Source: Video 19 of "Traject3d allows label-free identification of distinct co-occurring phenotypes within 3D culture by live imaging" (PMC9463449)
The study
The authors grow human prostate cancer PC3 cells and PC3-derived sublines from single cells on a thin layer of extracellular matrix, film them label-free by phase contrast (10x, IncuCyte), segment and track each object, and sort size, shape and movement measurements into data-driven "states" (letters A-P). Tracked objects with similar sequences of states are grouped into "trajectories".

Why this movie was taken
It is one of 23 animations, one per trajectory; this is trajectory 19. Panels, left to right: motif in 12 h bins (letter height = proportion of objects in that state); representative state outlines placed by principal components, with grey lines and circles for transitions between, or staying in, states (darker = higher proportion); phase image of one spheroid chosen computationally as representative, its outline coloured by current state, matching the letter colours; plot of its area (red), displacement (green) and distance travelled (blue) against frame number. One image per hour, printed clock 1 to 96 hrs. The subline of this spheroid and the scale are not stated.

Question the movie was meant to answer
Which states do objects in this trajectory occupy over four days, in what order, and how do the example's size, shape and movement change?

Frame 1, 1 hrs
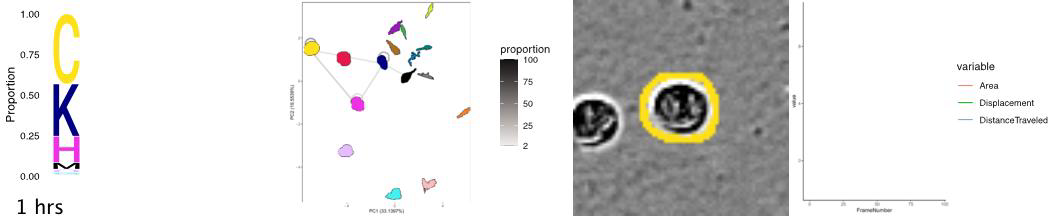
PC3 is a line of human prostate cancer cells derived from a bone metastasis. On a thin layer of extracellular matrix, such cells can stay rounded and divide into a compact spheroid held together by cell-cell adhesion, or they can grip the matrix through integrins, polymerise actin into protrusions and use actomyosin contraction to spread or crawl. The balance of adhesion, cortical tension and proliferation sets the outline of each object, so its shape is a label-free readout of behaviour. The experiment follows which shape states this group of objects passes through over four days, and how one example grows and moves.

At the start, the example is round and compact, in state C, with a smooth edge, a bright phase halo and no visible protrusions. This suggests a thick, weakly spread body in which cortical tension dominates over adhesion to the matrix. Its mottled interior does not settle whether it is one cell or a few packed together. A similarly round neighbour lies close by but separate, so contact or fusion is possible later. Across the trajectory, C is the largest share in the first bin, followed by K and then H, so the group already varies. Growth and movement have no plotted record yet.

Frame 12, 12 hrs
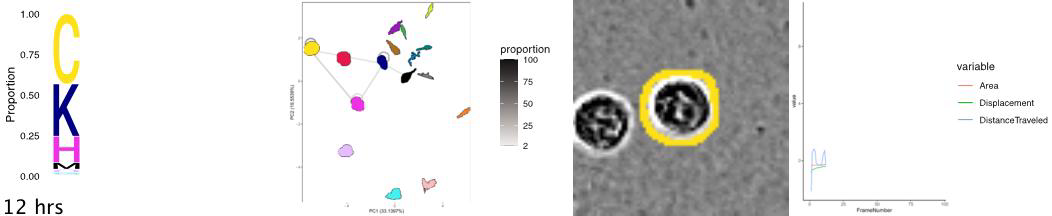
The example remains a compact, weakly spread body in state C. It sends out no protrusions and its outlined area changes little over the interval, so tension and cohesion probably still outweigh spreading on the matrix, and any proliferation is too slow to widen its outline over half a day. Its inside is not static: the mottled texture rearranges from hour to hour while the edge stays smooth. That fits cells or organelles shifting, or the whole body turning in place, though small focus changes could add to it, and no division can be made out.

The round neighbour comes nearer, the gap between the two dark bodies narrowing by about a quarter, with roughly half of that in the last two hours; it remains separate. Distance travelled shows two brief peaks on the plot, but peaks at the same hours appear in the plots of other trajectories too, so they probably reflect shared imaging shifts or pooled data and not jostling by this body. The group's C, K and H shares are unchanged because this is still the first 12 h bin.

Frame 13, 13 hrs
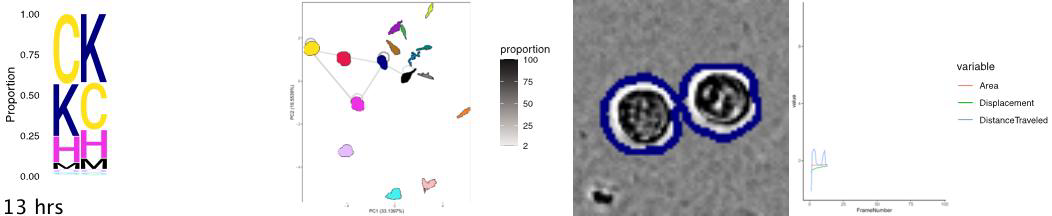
The example and its neighbour are now close enough to be tracked as one object, but they have not fused. Each keeps its own round body, smooth edge and halo, joined only at a narrow waist, and the gap between their dark bodies has hardly changed in the past hour. The switch from C to K therefore reports the paired, two-lobed outline more than any new spreading or growth by either body, and the halos meeting may be enough to cause it. Cell-cell adhesion could begin here, probably through N-cadherin, which PC3 cells place at their contacts (PMC3554680), but no flattened contact is visible yet.

The outlined area doubles in this one hour because a second body has been added, yet the plotted area and displacement show no step. Those curves are therefore probably smoothed or pooled, and cannot be read as this pair's own growth or movement. Neither body sends out clear protrusions, so each still looks dominated by cortical tension, and the apparent shift in position reflects recentring on the pair.

In the group's second 12 h bin, K overtakes C as the largest share, with H next and M small. Pairing may be one route into K: an example from another trajectory also turns from C to K when two neighbours are outlined together.

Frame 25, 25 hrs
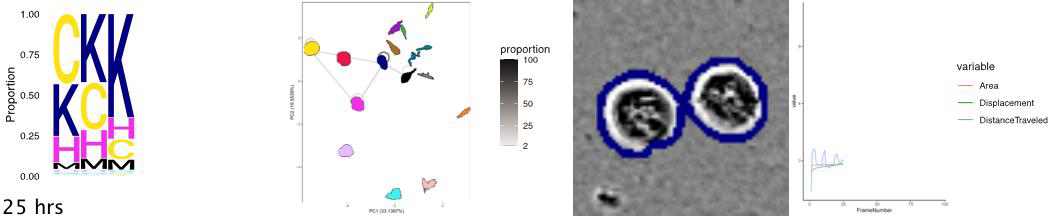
Both bodies of the pair open into two cells and pack back together, so each is now a doublet at least. The former neighbour opens first: it is two-lobed at 16 hrs, seamed at 19 hrs, split by a bright cleft at 20 hrs and clearly two cells at 22 hrs, before rounding up by 24 hrs. Its seam changes direction from hour to hour, so its cells probably turn around each other and may have been a pair from the start. The originally tracked body is smooth and round at 19 hrs, elongates at 20 hrs, and by 21 hrs a cleft separates two similar cells, which shift around each other and merge into one round outline by 25 hrs, about as wide as before. That sequence suits cytokinesis followed by adhesion-driven compaction, but a pre-existing doublet loosening, one daughter riding over the other, or failed cytokinesis remain possible.

The two bodies stay joined at a narrow waist without merging, so any adhesion between them is weaker than the cohesion within each. The pair's outlined area swells while both are open at 22 hrs and falls back as they compact, so any division has barely enlarged the footprint. Both bodies keep their places relative to a fixed speck of debris, so this is rearrangement in place.

The example remains in K, which now takes well over half of the group's third bin as C shrinks.

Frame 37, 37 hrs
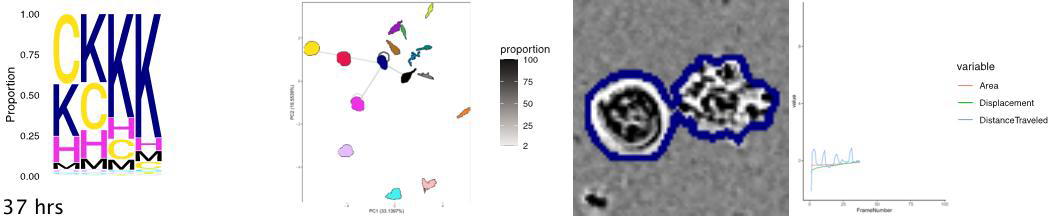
The two bodies now diverge: the former neighbour stays cohesive, while the originally tracked body, its partner, loses its smooth, tension-rounded form within about two hours. That partner is round and smooth at 27 hrs and coarsely pitted at 28 hrs. At 29 hrs its halo breaks up, a round knob stands out from its edge and its footprint jumps by about a third; through 37 hrs it stays granular with shifting knobs. Uncontrolled cortical blebbing and fragmentation, probably apoptosis, would fit; contraction and blebbing are label-free signs of apoptosis in HeLa cells (PMC12384366). Lytic death is possible. Cells loosening and putting protrusions onto the matrix is a weaker alternative, since no broad, thin lamella or crawling is visible.

The cohesive body keeps opening and closing. It widens with a central seam at 27 to 28 hrs, is clearly two cells at 29 and 31 hrs, recompacts by 35 hrs, is split by a complete bright cleft at 36 hrs and is one round body again at 37 hrs. Opening and closing this fast, without clear growth, favours a loosening doublet over a fresh division each time. A dark crescent lies along its partner-facing rim at 33 to 35 and 37 hrs but is absent at 36 hrs when the cells part; one cell wrapping the other is possible, though entosis is unproven.

The bodies remain linked at a waist, so K persists despite their different fates; K also reaches about three-quarters of the group's fourth bin.

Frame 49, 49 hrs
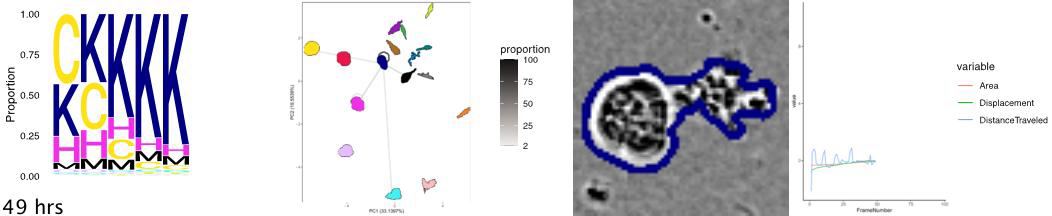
The two bodies diverge further: the cohesive one reveals a third cell and enlarges, while its ragged partner shrinks. The cohesive body is two cells parted by a bright cleft at 38 hrs and one round mass at 39 hrs; at 42 hrs a bright Y-shaped cleft divides it into three cells, which pack together again by 43 hrs. A division between 38 and 42 hrs would supply the third cell, but a cell hidden above or below the others could do so too, and no mitosis is resolved. The body flattens into an oval with a rough edge at 45 hrs, then rounds up again, wider and finely mottled; its footprint grows by about a third over the interval. Proliferation is the simplest explanation, though material crossing the junction, broad at 43 to 45 hrs before it thins, could contribute and cannot be followed.

Its rim crescent is missing at 39 hrs but returns at 40 and 42 hrs, so one cell flattened over the others remains possible; engulfment is not shown.

The partner is still broad at 43 hrs, but by 47 to 49 hrs it has collapsed into a small, knobbly remnant on a thin neck, its footprint down by about a third. Shrinkage without a spreading lamella strengthens the case for apoptosis, though no death marker is present.

These opposite changes nearly cancel, so the outlined area is almost unchanged and K persists. K reaches about four-fifths of the group's fifth bin, with a faint new transition from K to a distant state showing that a few objects leave it.

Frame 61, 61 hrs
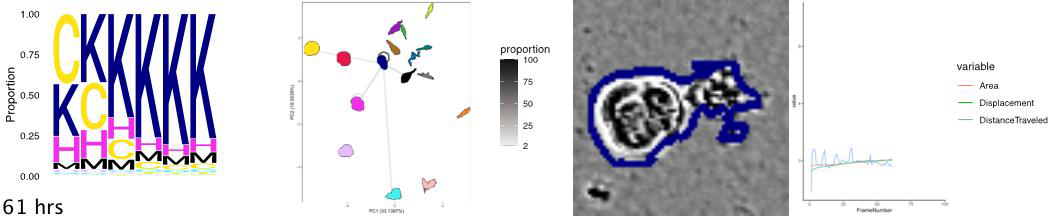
The cohesive body mainly rearranges rather than grows. Its footprint ends about where it was at 49 hrs, but its cells keep loosening and repacking: at 52 hrs a deep bright cleft sets off one rounded lobe from the rest, by 53 hrs the mass has closed again, seams show at 55 hrs and a shallow notch at 59 hrs. By 61 hrs another cleft separates two rounded lobes, probably cells or small cell groups. Division could produce this, but no mitotic rounding is resolved, and the same body has opened and reclosed many times, so loosening adhesion is at least as plausible. A thin rim crescent on the partner-facing side, seen from 50 to 53 hrs and again at 57 to 61 hrs, keeps the thin-cell idea open, though a phase fringe could mimic it.

The ragged partner does not recover a smooth cortex and shrinks by roughly another fifth. A knob hangs from it from 57 hrs; at 59 hrs this knob and one beyond its tip are both resolved as separate fragments, although the outline often joins them to it. That is consistent with fragmentation of a dying body, still unproven. Its attachment keeps the example in K.

The outlined area falls by about a tenth as the partner shrinks, which the gently rising plotted curve does not show. The group's K share plateaus near three-quarters to four-fifths.

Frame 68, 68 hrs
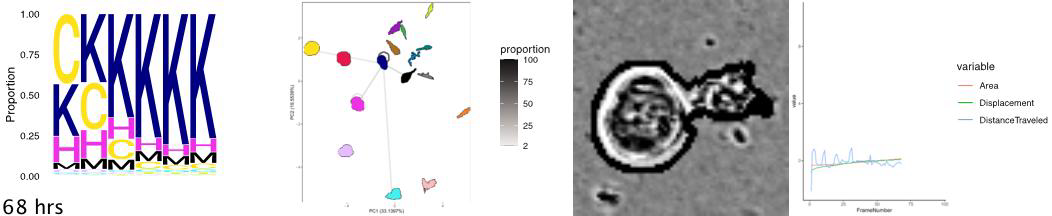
The cohesive body closes its cleft quickly, opens once more and closes again, which points to reversible contacts held in check by adhesion and cortical tension. One of the two lobes at 61 hrs turns ragged and knobby at 62 hrs, and by 63 hrs the whole body is a single smooth sphere. Blebbing as cells finish dividing, followed by compaction, could look like this, but so could a loosened cell being drawn back in. The sphere lasts only an hour: at 64 hrs a diagonal seam and notches at the edge mark two lobes, and by 65 hrs the body is round again. It then holds to 68 hrs with its interior reshuffling. Its apparent tightening at 67 hrs, with a thicker halo, is brief and could be a focus change. The rim crescent facing the partner survives compaction, so a thin wrapping cell remains possible, though a phase fringe does too.

The partner stays a ragged, tethered remnant. Its hanging knob moves in and out of the outline while staying beside it, so it is probably a fragment already shed or barely attached. The example now enters M, probably because this round-body-plus-tail outline crosses a shape boundary, not because cells begin crawling: both bodies hold their places relative to a fixed speck of debris. The group's sixth bin is unchanged.

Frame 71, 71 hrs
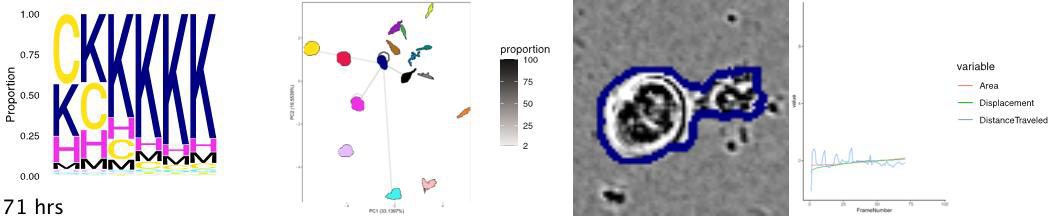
The cohesive body begins to loosen internally again while a thin layer along its partner-facing side becomes more distinct. It is a single mottled mass at 69 and 70 hrs, but by 71 hrs its dark core looks smaller, with a bright notch at the edge away from the partner and a bright seam inside. That probably marks two cells or small cell groups re-rounding against each other; early division is possible, though a focus change could exaggerate it.

The rim crescent is now a long arc separated from the core by a bright band, and it ends in a corner that deforms the outer edge. This favours a real thin structure, such as a flattened wrapping cell, over a simple phase fringe, but does not show engulfment.

The partner remains a ragged, tethered remnant. A loose fragment below it joins the outline only at 70 hrs, and the knob at its tip lies outside the outline at 71 hrs, as it did at 67 hrs. The example returned to K by 69 hrs, supporting M as a brief boundary crossing. The outlined area dips at 71 hrs with the smaller body and the excluded fragments, but neither body shifts relative to a fixed speck.

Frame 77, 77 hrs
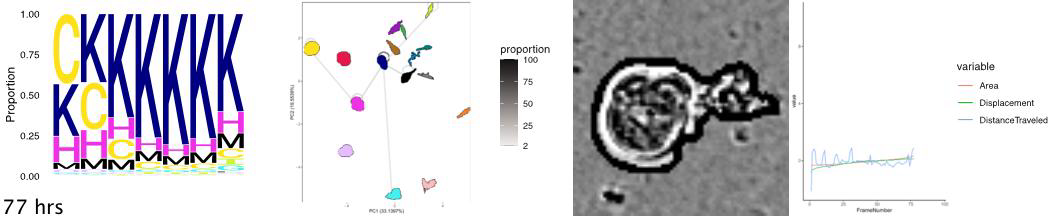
The cohesive body re-expands and keeps rearranging instead of separating into the two cells suspected at 71 hrs. Its small core fills out by 72 to 73 hrs, the notch closes and the mottled interior reshuffles hourly while the halo stays thick. Rounding followed by relaxation, perhaps around a division, would fit, but focus could explain part of it and no daughters are resolved. At 77 hrs a new notch outlines a lobe on the side nearest the partner, so cohesion may be loosening again.

The rim arc is clear at 72 to 73 hrs, fainter at 74 hrs, clear again at 75 to 76 hrs and lost beside the partner at 77 hrs, though a segment remains along the body's lower flank. Its loss there coincides with the new lobe, so a thin cell that shifts as the mass rearranges would fit; a fringe remains possible.

The partner remains a ragged, tethered remnant. Its pointed tip comes from a small knob that the outline leaves out at 74 hrs and takes in again by 75 hrs. The example re-enters M at 77 hrs without evident migration, again suggesting a shape-boundary crossing. Across the group's seventh bin, K falls to about three-fifths as H and M gain, so objects are becoming more varied.

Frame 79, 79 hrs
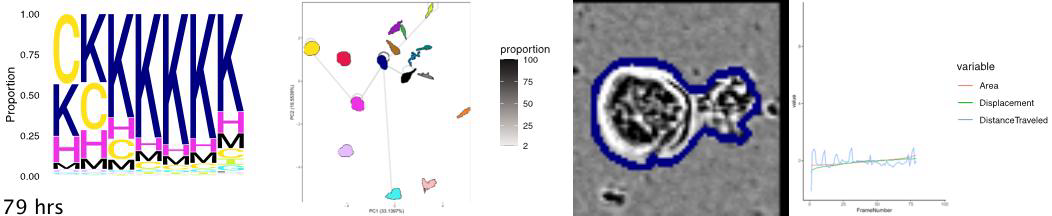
The cohesive body closes its loosening lobe within an hour, and the thin layer on its partner-facing side becomes continuous again. At 78 hrs it is a smooth sphere with a reshuffled interior, so cohesion and cortical tension still win. By 79 hrs a long dark arc is separated from the core by a bright band and ends at a small notch in the outer edge. The arc's repeated return to the same side, now with an edge deformation, adds weight to the thin-cell idea. A shifting cell cap seen in and out of focus could explain it, but there is no evidence of engulfment.

The partner is still a ragged remnant and sheds nothing new. Its pointed tip disappears only because the outline now leaves out the small knob beyond it, which was already resolved as separate at 67, 71 and 74 hrs. In the same way the loose fragment beside it is taken into the outline at 78 hrs and leaves a knob at 79 hrs.

This change in which fragments are outlined probably explains the return to K. Distance travelled peaks on the plot near here, but other trajectories' plots peak at the same hours, so it says little about this body; both bodies keep their places relative to a fixed speck, arguing against migration.

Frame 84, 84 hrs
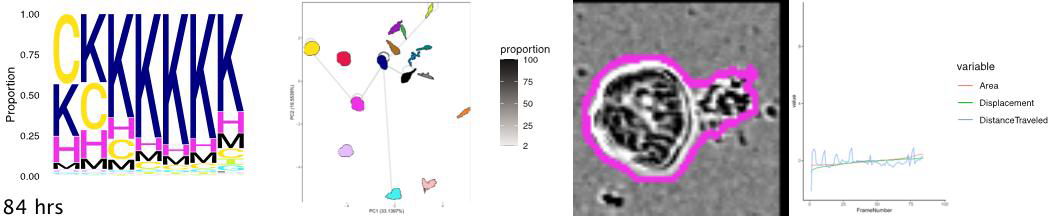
The cohesive body stays bound together while its cells keep rearranging, and it ends the interval somewhat enlarged. A notch beside the thin layer deepens at 80 hrs, closes by 81 hrs as the body becomes oval, and a similar one appears at 83 hrs. By 84 hrs the core fills more of the outline and a bright diagonal seam crosses it, suggesting cells or small groups partly separating inside a still continuous mass. Proliferation could explain the fuller core, but flattening or a focus change could too, and no division is resolved.

The rim arc varies in clarity but recurs on the partner-facing side, strengthening the case for a thin peripheral cell over a chance fringe, without showing engulfment.

The partner remains a ragged tethered remnant. Nearby fragments move in and out of the tracked outline, so apparent joining need not mean reattachment. At 84 hrs the main body is larger, the outer fragments are left out and the outline slopes across the waist, making the whole the least elongated it has been since pairing. The example enters H for the first time, probably another shape-boundary crossing: the outlined area is about a tenth above that at 79 hrs, and neither body has migrated relative to a fixed speck.

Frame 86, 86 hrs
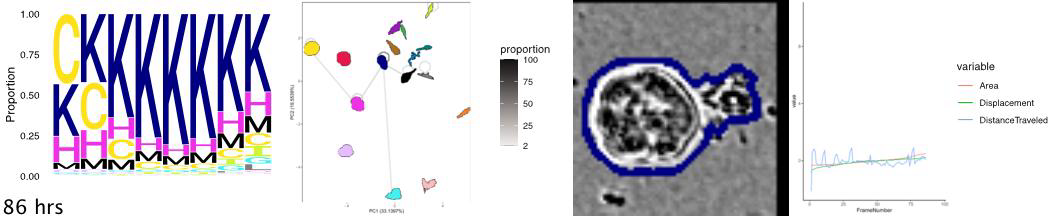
The cohesive body recompacts once more without separating, so adhesion and cortical tension still hold its cells together. The diagonal seam seen at 84 hrs breaks into shorter bright streaks at 85 hrs, when the body bulges obliquely on its partner-facing side. By 86 hrs it is rounder again, with patchy bright gaps still scattered through a reshuffled interior, so its cells remain partly loosened inside a closed outline. Modest proliferation or slight flattening could explain the broader body; no division is resolved. The rim arc fades during the bulge, then returns as a long continuous curve, fitting a thin peripheral cell that deforms with the mass, although focus could modulate it.

The partner remains a tethered, ragged remnant. The fragment beyond its tip is taken into the outline at 85 hrs and left out at 86 hrs, yet K persists, so fragment exclusion alone cannot explain the earlier H call; the example probably sits near the H/K boundary.

In the group's eighth bin, K falls to about half as minor states gain, extending the diversification, while this example stays in place.

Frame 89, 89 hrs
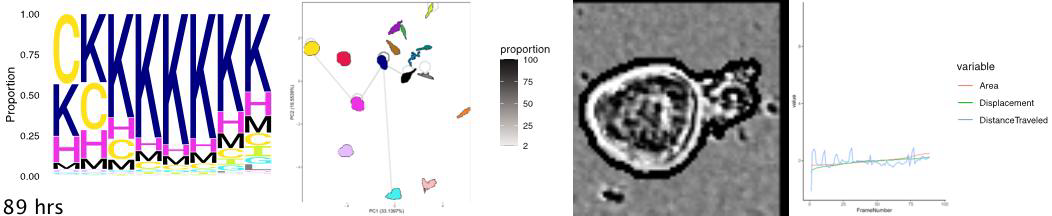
The cohesive body stays bound together, but its contents keep reorganising and it begins to bulge away from the partner. At 87 hrs a bright curved seam outlines a rounded, cell-like mass inside it. By 88 hrs that seam has broken up within a rounder, coarsely mottled body, and by 89 hrs the side away from the partner tapers to a blunt end. Cells sliding past each other, or one pushing outward, would explain this. Early spreading onto matrix is possible, but the thick halo and lack of a thin protrusion argue against it, and no division is resolved.

The rim arc persists through every hour here, even as the core reshapes, further favouring a thin peripheral cell over a focus artefact.

The partner remains ragged and tethered, with a pointed tip at 87 hrs and a knobbed one at 89 hrs. The example goes M, K, M, so it sits near that boundary too. The pair keeps its place relative to a fixed speck and its outlined area barely changes, so these calls do not report migration.

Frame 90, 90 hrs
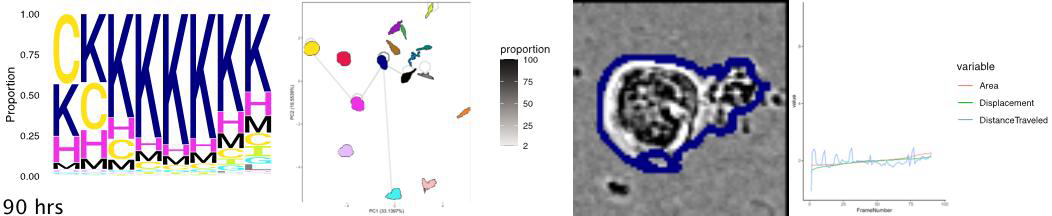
The cohesive body pulls its blunt bulge back in within the hour, so cortical tension and cohesion overcome that outward push. The bulge's quick reversal weakens the case for early spreading onto matrix. As the outer form rounds up, the interior loosens on the partner-facing side: a bright wedge opens between the dark core and a greyer cap beneath the rim. One cell or small group there is probably rounding away from the rest. Division could also open such a gap, but no daughters are resolved.

The long rim arc breaks up, leaving its clearest dark segment below the wedge. A peripheral cell thickening into the cap would fit, although a focus change could blur the arc instead.

A small bump appears in the outline at the body's edge, between the halo and open matrix. It could be a bleb or shed material, but the outline may simply have captured halo.

The partner remains a ragged, tethered remnant. Rounding probably returns the example to K; the outlined area drops slightly as the bulge retracts, and the pair stays in place.

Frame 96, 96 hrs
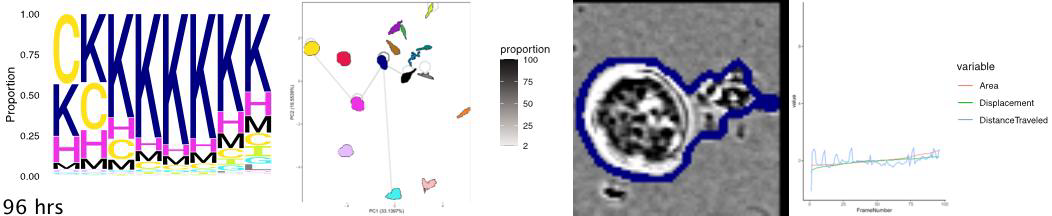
The cohesive body again shows itself as several cells held in one compact mass. The wedge seen at 90 hrs becomes a branching set of bright clefts at 91 to 92 hrs, outlining at least three lobes, probably cells, as the Y-shaped cleft did at 42 hrs. The clefts shift hourly, with a notch and blunt taper at 94 hrs, then break into scattered bright spots inside a rounder body by 96 hrs. Cells are probably loosening and re-adhering around shared gaps; proliferation probably contributed to a body whose footprint is now about two and a half times that at pairing, but no division is resolved and a lumen is unproven. The rim arc persists, sometimes doubled, so a fringe contribution stays possible beside the thin peripheral cell.

The edge bump disappears within an hour, favouring captured halo or a transient bleb. The partner ends as a tethered, ragged remnant, probably dead or dying.

K holds throughout. Both bodies remain where they were relative to a fixed speck, the cohesive one shifting by well under half its own width since pairing. Over four days this example pairs, one body enlarges and rearranges in place while the other breaks down, and its group moves from C/K to K dominance, then partly diversifies.

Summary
PC3 cells on thin matrix balance cell-cell cohesion and cortical tension against spreading on the matrix. Here cohesion and tension mostly win. From 1 to 12 hrs the tracked body stays round and compact. At 13 hrs it and a similar neighbour come close enough to be tracked as one object, joined at a narrow waist but never visibly fused. From 16 to 24 hrs both bodies open into two cells and recompact.

Their fates then diverge. The originally tracked body turns pitted at 28 hrs, blebs and swells at 29 hrs, and collapses by 47 to 49 hrs into a tethered remnant, probably by apoptosis, although no death marker is present. The neighbour repeatedly opens bright clefts (for example at 29, 36, 38, 52, 61 and 64 hrs) and closes them, often within an hour or two. It shows three cells at 42 hrs and at least three lobes at 91 to 92 hrs. Its footprint grows about two and a half times from 13 hrs to the end. Proliferation probably contributes, but no division is clearly resolved. Neither body shows a clear lamella or crawling, and both keep their places relative to a fixed speck, so the system rearranges in place.

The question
The movie answers this partly. The group starts mostly in C, then K and H. K leads from the second bin, reaches about four-fifths by the fifth and sixth, then falls to about half by the eighth as H, M and minor states gain.

The example goes from C to K at 13 hrs and mostly stays there, with brief M calls at 68, 77, 87 and 89 hrs and H at 84 hrs. These brief calls probably mark shape boundaries, partly because loose fragments enter and leave the outline. The first K call comes from pairing, which doubles the outlined area in an hour. That area rises by about a fifth at 29 hrs as the dying body swells, falls as it shrinks, and ends highest.

The plot does not report this example reliably. Its area and displacement rise smoothly through the pairing step, and its distance peaks recur at the same hours in the four other trajectories compared. The curves are probably smoothed or pooled, with shared imaging shifts making the peaks.

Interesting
First, paired bodies meet opposite fates. Followed hour by hour against a fixed speck, the originally tracked body is the one that broke down. Breakdown is very likely, apoptosis probable. Caspase-3/7 and membrane-integrity dyes, with each body tracked separately, would test this; comparing paired and isolated bodies would show whether contact matters.

Second, the surviving body loosens and recompacts over hours, and an example in another trajectory also opens into two cells and rounds up again. PC3 cells hold clusters with N-cadherin but lack α-catenin, part of the cadherin complex that binds actin (PMC3554680), so weak, reversible contacts are a reasonable guess; repeated division with compaction is the alternative. I am confident of the remodelling, not the cause. Nuclear and membrane reporters, plus α-catenin re-expression, cadherin blocking or myosin inhibition, would separate these.

Third, a thin arc recurs on the partner-facing side from 33 hrs, most clearly at 71 hrs and later, sometimes with a deformed edge. A similar arc appears in an unpaired example from another trajectory, so a dying partner is not needed for it. It may be a flattened peripheral cell or a phase fringe; confidence is low to moderate. Confocal sections with mosaic membrane labels would decide.

